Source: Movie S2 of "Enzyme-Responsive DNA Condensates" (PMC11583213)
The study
The authors build cell-free, membrane-less condensates from synthetic DNA nanostars (four-armed DNA junctions that link through sticky ends into a porous network). Each nanostar carries a single-stranded DNA anchor to which a nucleic-acid substrate can hybridise. They test how nucleic-acid-cleaving enzymes act on substrates held in the condensates.

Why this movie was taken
It is part of the basic test with one substrate and one enzyme. Condensates were first loaded with a 40 nt RNA strand complementary to the anchor and labelled with Atto 488 (shown in magenta), then RNase H was added at 50 U/mL. RNase H cuts RNA only when it is paired with DNA. The fluorescence reports where the labelled RNA is; the DNA network itself is not labelled. Layout, judged from the frames: left, bright field; middle, epifluorescence; right, overlay. The printed clock runs from 0 to 30 min, with 31 frames, so about 1 min apart. Buffer at 30 °C, pH 8.0. Scale bar 10 µm.

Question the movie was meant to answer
Does the RNA signal in the condensate change after RNase H is added, how fast and where, and does the condensate itself change?

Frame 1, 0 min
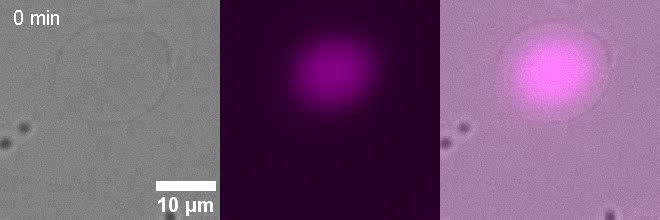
The system is a synthetic droplet held together only by base pairing: four-armed DNA nanostars join through their sticky ends into a porous, membrane-less network, and each nanostar offers a single-stranded DNA anchor. The Atto 488-labelled 40 nt RNA pairs with this anchor, so the droplet concentrates an RNA–DNA hybrid, which is the form RNase H cuts. The enzyme should hydrolyse the RNA strand and spare the DNA; short fragments would then pair too weakly to stay and could diffuse out through the pores. Loss of signal would therefore report cutting plus escape, and the experiment asks whether it occurs throughout the droplet or from its surface inward, and whether the network survives.

At clock 0 the network is intact, with a thin, smooth, slightly oval outline about 19 by 17 µm; its faintness fits a dilute, water-rich gel. The RNA is held inside, far above the surrounding buffer, but in a central zone only about 11 µm wide at half its peak signal, roughly 60% of the droplet's diameter, leaving a dim outer shell. RNase H has very probably already cleared RNA from the periphery before imaging began. The thinner edge of a rounded droplet also looks dimmer in epifluorescence, but that is not enough: in the authors' loading movie of the same RNA without enzyme, the signal of a filled droplet spans more than 80% of its diameter. Incomplete loading would leave the opposite pattern, since there the RNA fills the rim first and the centre last.

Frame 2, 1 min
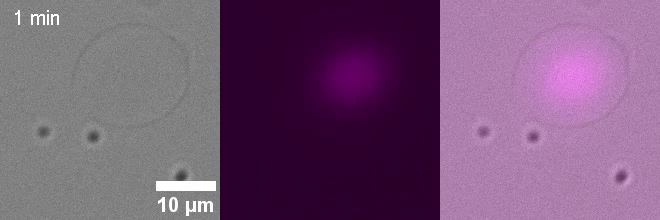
RNase H is very probably cutting the RNA strand of the anchored hybrids, and the labelled fragments are leaving the droplet within a minute. The central RNA signal falls by about 40% above background, judged from display brightness, and the RNA-rich zone narrows from about 11 to 9 µm at half its peak while staying centred in the droplet. Photobleaching alone would dim the RNA without narrowing its profile, so the shrinkage favours loss from the surface inward and supports an already cleared outer shell. Probably the enzyme binds and cuts the dense hybrids it meets first, which slows its advance to the core. The centre nevertheless dims more than a zone that merely became about a fifth narrower should, so some cutting probably already reaches inside. The boundary is gradual, but out-of-focus light could hide a sharper front.

The DNA network keeps its smooth outline at about 19 by 17 µm, perhaps smaller by 1%, so it survives the loss of part of its RNA, as expected if the enzyme spares DNA. The whole droplet has drifted about 3 µm, carrying its RNA core with it. The surrounding buffer becomes clearly brighter, by about 6% of the core's starting excess, consistent with released fragments, though a shift in background could contribute.

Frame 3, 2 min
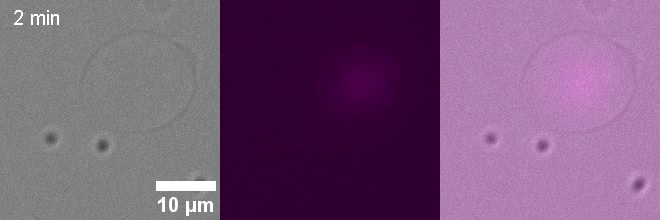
RNase H has now very probably reached the centre of the droplet and is clearing the last hybrid-rich core. The RNA signal there drops by more than half above background, judged from display brightness, against about 40% in the previous minute. The remaining zone stays centred and narrows again, from about 9 to 8 µm at half its peak, so loss from the surface inward continues. The centre dims far more than this narrowing alone would cause, so enzyme is probably also cutting within the core; a sharp front with untouched RNA inside it fits less well, although epifluorescence sums light through depth and blurs the edge. The faster fractional loss suits a core with little RNA left to shield its centre.

The buffer signal rises again, which strengthens the case for labelled fragments escaping, though a background shift could still contribute.

The DNA network keeps its smooth outline but contracts slightly, from a mean diameter of about 18.2 to 17.9 µm. Losing its RNA probably lets it tighten, because each anchored strand adds bulk and negative charge to the gel. Nearby particles move in roughly the same direction as the droplet, so its shift is mostly shared drift.

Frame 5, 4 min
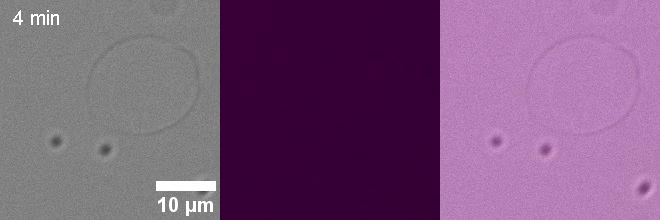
RNase H has now very probably cut nearly all of the anchored RNA. By 3 min only a trace, about 6% of the starting excess, remains in the droplet's core, and by 4 min the droplet cannot be told apart from the buffer. The fractional loss per minute has risen, from about 40% to over half to nearly 80% and then to all that can be detected. Steady bleaching or first-order cutting throughout the droplet would remove a constant fraction. The acceleration, together with the narrowing seen earlier, fits enzyme closing in on a shrinking core; enzyme still mixing in, or a need for several cuts before the labelled piece lets go, could also contribute.

The buffer is brighter than at 2 min, consistent with released fragments, and the interior now matches it, suggesting they pass freely through the pores. Enzyme entry and cutting, rather than escape of fragments, therefore probably set the pace. A percent or two of uncut RNA could still hide in the background.

The DNA network persists with a smooth outline but contracts a little further, to about 19 by 16 µm. Its mean diameter has fallen from 18.3 to about 17.6 µm since the first frame, some 4%, in step with the RNA loss. In the authors' loading movie a droplet taking up the same RNA swells by about 8%, and binding of complementary DNA also swells another kind of DNA condensate, partly through its charge [PMC12373509]. The contraction therefore probably reverses swelling caused by the RNA rather than eroding the network, whose base-paired links evidently do not depend on the cargo.

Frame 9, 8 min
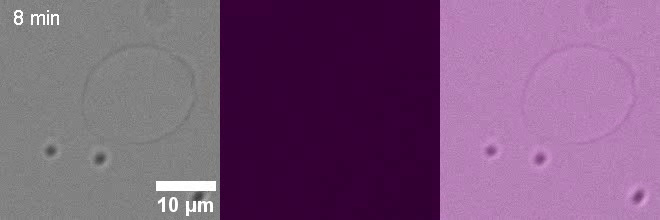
The reaction has very probably run to completion: no RNA signal reappears in the droplet between 4 and 8 min, and its interior stays indistinguishable from the buffer. The anchors should now be mostly unpaired, yet the released label does not build up on them again. This fits RNase H having cut the RNA into pieces too short to re-pair stably, although rebinding below the detection limit cannot be excluded. The buffer signal shows no further clear rise, as expected once little substrate is left to release.

The DNA network is unchanged at about 18–19 by 16–17 µm, so four more minutes with enzyme and without visible RNA neither shrink nor dissolve it. The droplet also keeps its slightly oval outline instead of rounding up, probably because its sticky-end bonds rearrange slowly or it adheres to the glass. Its shift of nearly 2 µm is shared by the neighbouring particles, so it is drift of the whole field.

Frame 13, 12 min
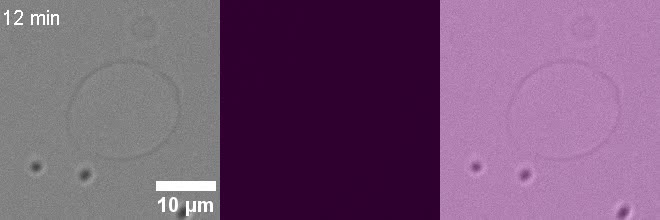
The condensate has settled into a state with no detectable RNA. From 8 to 12 min no signal returns above the buffer, so no labelled RNA visibly re-pairs with the anchors, consistent with RNase H having cut it into pieces too short to hold.

The signal now dims slightly and evenly inside and outside the droplet. This probably reflects released fragments spreading into the wider chamber, bleaching of the free label, or a drift in illumination. It cannot be further cutting of anchored RNA, since the droplet holds no visible excess to lose, and the even dimming fits a network whose pores leave the free label equilibrated with the buffer.

The DNA network still measures about 19 by 16–17 µm, with the same oval outline, so continued exposure to RNase H does not visibly erode it. The droplet and its neighbouring particles keep their spacing while all shift about 3.5 µm together. This is drift of the field, and probably means they rest on the same glass surface.

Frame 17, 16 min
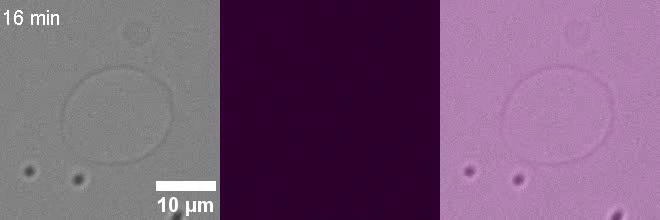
The condensate stays at its end state: the DNA network persists with no detectable RNA cargo. The droplet interior remains indistinguishable from the buffer from 12 to 16 min, so the released label still shows no visible return to the anchors. Inside and outside dim together a little further, continuing the previous decline, which probably reflects free label spreading away or bleaching, or a slow change in background.

The network measures about 19 by 16 µm, with no measurable change in this interval, and keeps its oval outline. Its sticky-end links therefore still hold at 30 °C, more than ten minutes after the RNA signal was lost, with no sign of slow DNA degradation. A faint ring about 4 µm wide beside the droplet, possibly a smaller condensate, also persists. If it is one, its higher surface-to-volume ratio should make erosion easier to see, and none is evident.

The droplet and nearby particles shift together by about 1.4 µm, less than in the previous interval, so this is again drift of the field.

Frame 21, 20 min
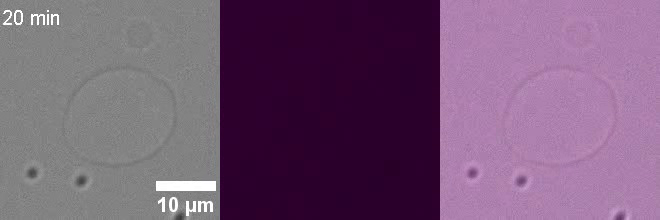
The condensate shows no structural change from 16 to 20 min: its DNA network persists while the RNA signal stays indistinguishable inside and out. The shared signal of droplet and buffer dims slightly again, as expected if free fragments keep spreading into the chamber or bleach, although a background change would look the same. With the anchored substrate very probably exhausted, RNase H has little left to cut, and the released label still does not gather on the anchors.

The network remains about 19 by 16 µm with the same oval outline. Its edge contrast against the buffer is also similar, so there is no sign of swelling or thinning of the gel, although a modest change in DNA density would be hard to see without a DNA label. The faint neighbouring ring, if it is a small condensate, also keeps its size and its distance from the droplet, giving no evidence of material passing from the small body to the large one. The droplet, ring and particles shift together by only about 0.5 µm, so the field drift has nearly stopped.

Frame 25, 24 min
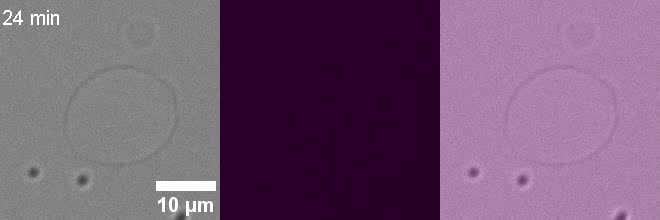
The condensate remains at its end state from 20 to 24 min: the DNA network holds and no RNA signal rises above the buffer. About 20 min after its RNA became undetectable, the droplet still measures about 19 by 16 µm with the same oval outline. The sticky-end links therefore show no sign of failing at 30 °C, as expected if RNase H leaves DNA intact. The possible small condensate beside it also keeps its size and spacing, and the field shifts by only about 0.3 µm.

The even signal of buffer and droplet has now faded nearly to the buffer level of the first frame, so most of the earlier rise is gone. A pulse of fragments released over the first few minutes and then diluted into the chamber would do this; bleaching or a background change remain possible. Because no excess stays behind in the droplet, the fading also shows that the network retains none of the released label detectably.

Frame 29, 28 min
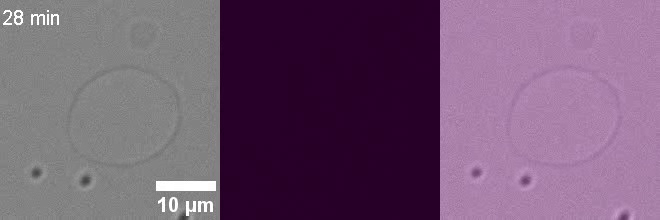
The condensate stays at its end state from 24 to 28 min: the DNA network persists and no RNA signal rises above the buffer inside it. The droplet still measures about 18–19 by 16–17 µm with the same oval outline, and the possible small condensate beside it keeps its size and distance. All of them, with the particles, shift together by about 0.5 µm, which is field drift.

The system has therefore spent about 24 min without detectable cargo, after losing it in roughly 4 min. Spontaneous unpairing is an unlikely cause of that loss, because a fully paired 40 nt RNA–DNA hybrid should be very stable at 30 °C, and intact RNA would be expected to re-pair with the anchors. Cutting by RNase H explains both the loss and the lack of return, although this movie has no enzyme-free control. The anchors are probably still intact, but the unlabelled DNA cannot show whether they could bind fresh RNA.

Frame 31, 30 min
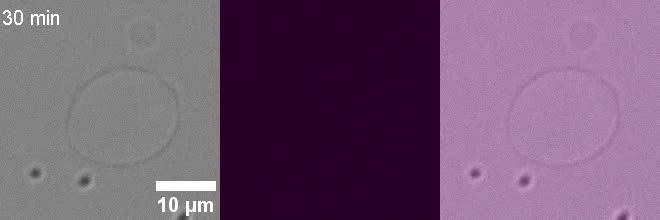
The condensate ends the movie as an intact DNA network without detectable RNA cargo. From 28 to 30 min no signal rises above the buffer inside it, and the droplet still measures about 19 by 16 µm with the same oval outline. The possible small condensate beside it is also unchanged, and the field drifts by only about 0.2 µm.

Over the whole movie, the RNA signal disappeared within about 4 min, while the network held for the full 30 min. It did contract by about 4% in diameter, but only while the RNA was leaving, and has kept a constant size since. This fits RNase H entering the porous gel, cutting the RNA strand of the anchored hybrids and leaving the DNA links alone: the cargo probably swells the network slightly but does not hold it together. The narrowing of the RNA-rich zone over the first two minutes suggests clearance from the surface inward. Whether a sharp reaction front existed stays open, because the core dimmed as it narrowed, epifluorescence blurs depth, and much of the clearance fell within a few one-minute frames.

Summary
Four-armed DNA nanostars join through their sticky ends into a porous, membrane-less condensate whose anchors hold labelled RNA as an RNA–DNA hybrid. RNase H very probably enters through the pores and cuts the RNA strand, and the labelled fragments then unpair and diffuse out. At 0 min the RNA fills a central zone about 11 µm wide at half its peak, in a droplet of about 19 by 17 µm, inside a dimmer shell that has very probably been cleared already. By 1 min the core has lost about 40% of its signal and the zone has narrowed to about 9 µm. By 2 min more than half of the remainder is gone and the zone is about 8 µm wide, by 3 min about 6% of the original excess is left, and by 4 min the interior matches the buffer. The buffer brightens until about 5 min, consistent with released fragments, then fades evenly inside and out until it is nearly back at its first level by 24 min. The droplet's mean diameter falls from about 18.3 to 17.6 µm while the RNA leaves, then stays at 17.5 µm to 30 min, with a smooth, slightly oval outline of about 19 by 16 µm. No RNA signal returns.

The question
This movie answers most of it. Frames 0–4 min clearly show that the RNA signal disappears from the condensate within about 4 min of the first frame. The condensate itself contracts by about 4% in diameter over the same minutes, and from 4 to 30 min it persists without measurable swelling, erosion or dissolution; its DNA density is not reported. Where the loss starts is less certain. The dim shell at 0 min, much wider than in the authors' loading movie of the same RNA, and the narrowing over the first two minutes favour clearance from the surface inward. The core also dims more than its narrowing explains, so cutting probably reaches inside before the edge is gone, but widefield blur and one-minute sampling hide the front's shape. Cutting by RNase H is the best explanation. This movie has no enzyme-free control, but in the loading movie without enzyme the RNA signal holds steady from 89 to 120 min at one frame per minute; free RNA there could replace losses.

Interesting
First, fractional RNA loss accelerates until 3–4 min. This could mean a shrinking core, several cuts needed before release, or enzyme still arriving. Some particles change position relative to the droplet in the first minutes and then stay put, so the chamber may still have been settling. My confidence is moderate for the acceleration, low for its cause. Confocal imaging of labelled RNase H across droplet sizes and enzyme doses could separate these.

Second, released label shows no visible return to the anchors, so the pieces are probably too short to re-pair. I am fairly confident. Gel analysis of the fragments, and adding fresh labelled RNA after inactivating the enzyme, would test fragment length and anchor reuse.

Third, the droplet contracts as its RNA leaves and then stops. In the authors' other movies a droplet swells by about 8% in diameter while loading the 40 nt RNA, and droplets digested of 14 and 25 nt RNA shrink by about 1.5% and 3%, so bound RNA probably swells the gel through its bulk and charge; binding of charged DNA swells another DNA condensate [PMC12373509]. I am fairly confident of the contraction, moderately of its cause, since these are single droplets. Measuring many droplets across RNA lengths and salt levels would test it. The emptied droplet also stays oval, which suggests slow sticky-end rearrangement or adhesion to glass, with low confidence.

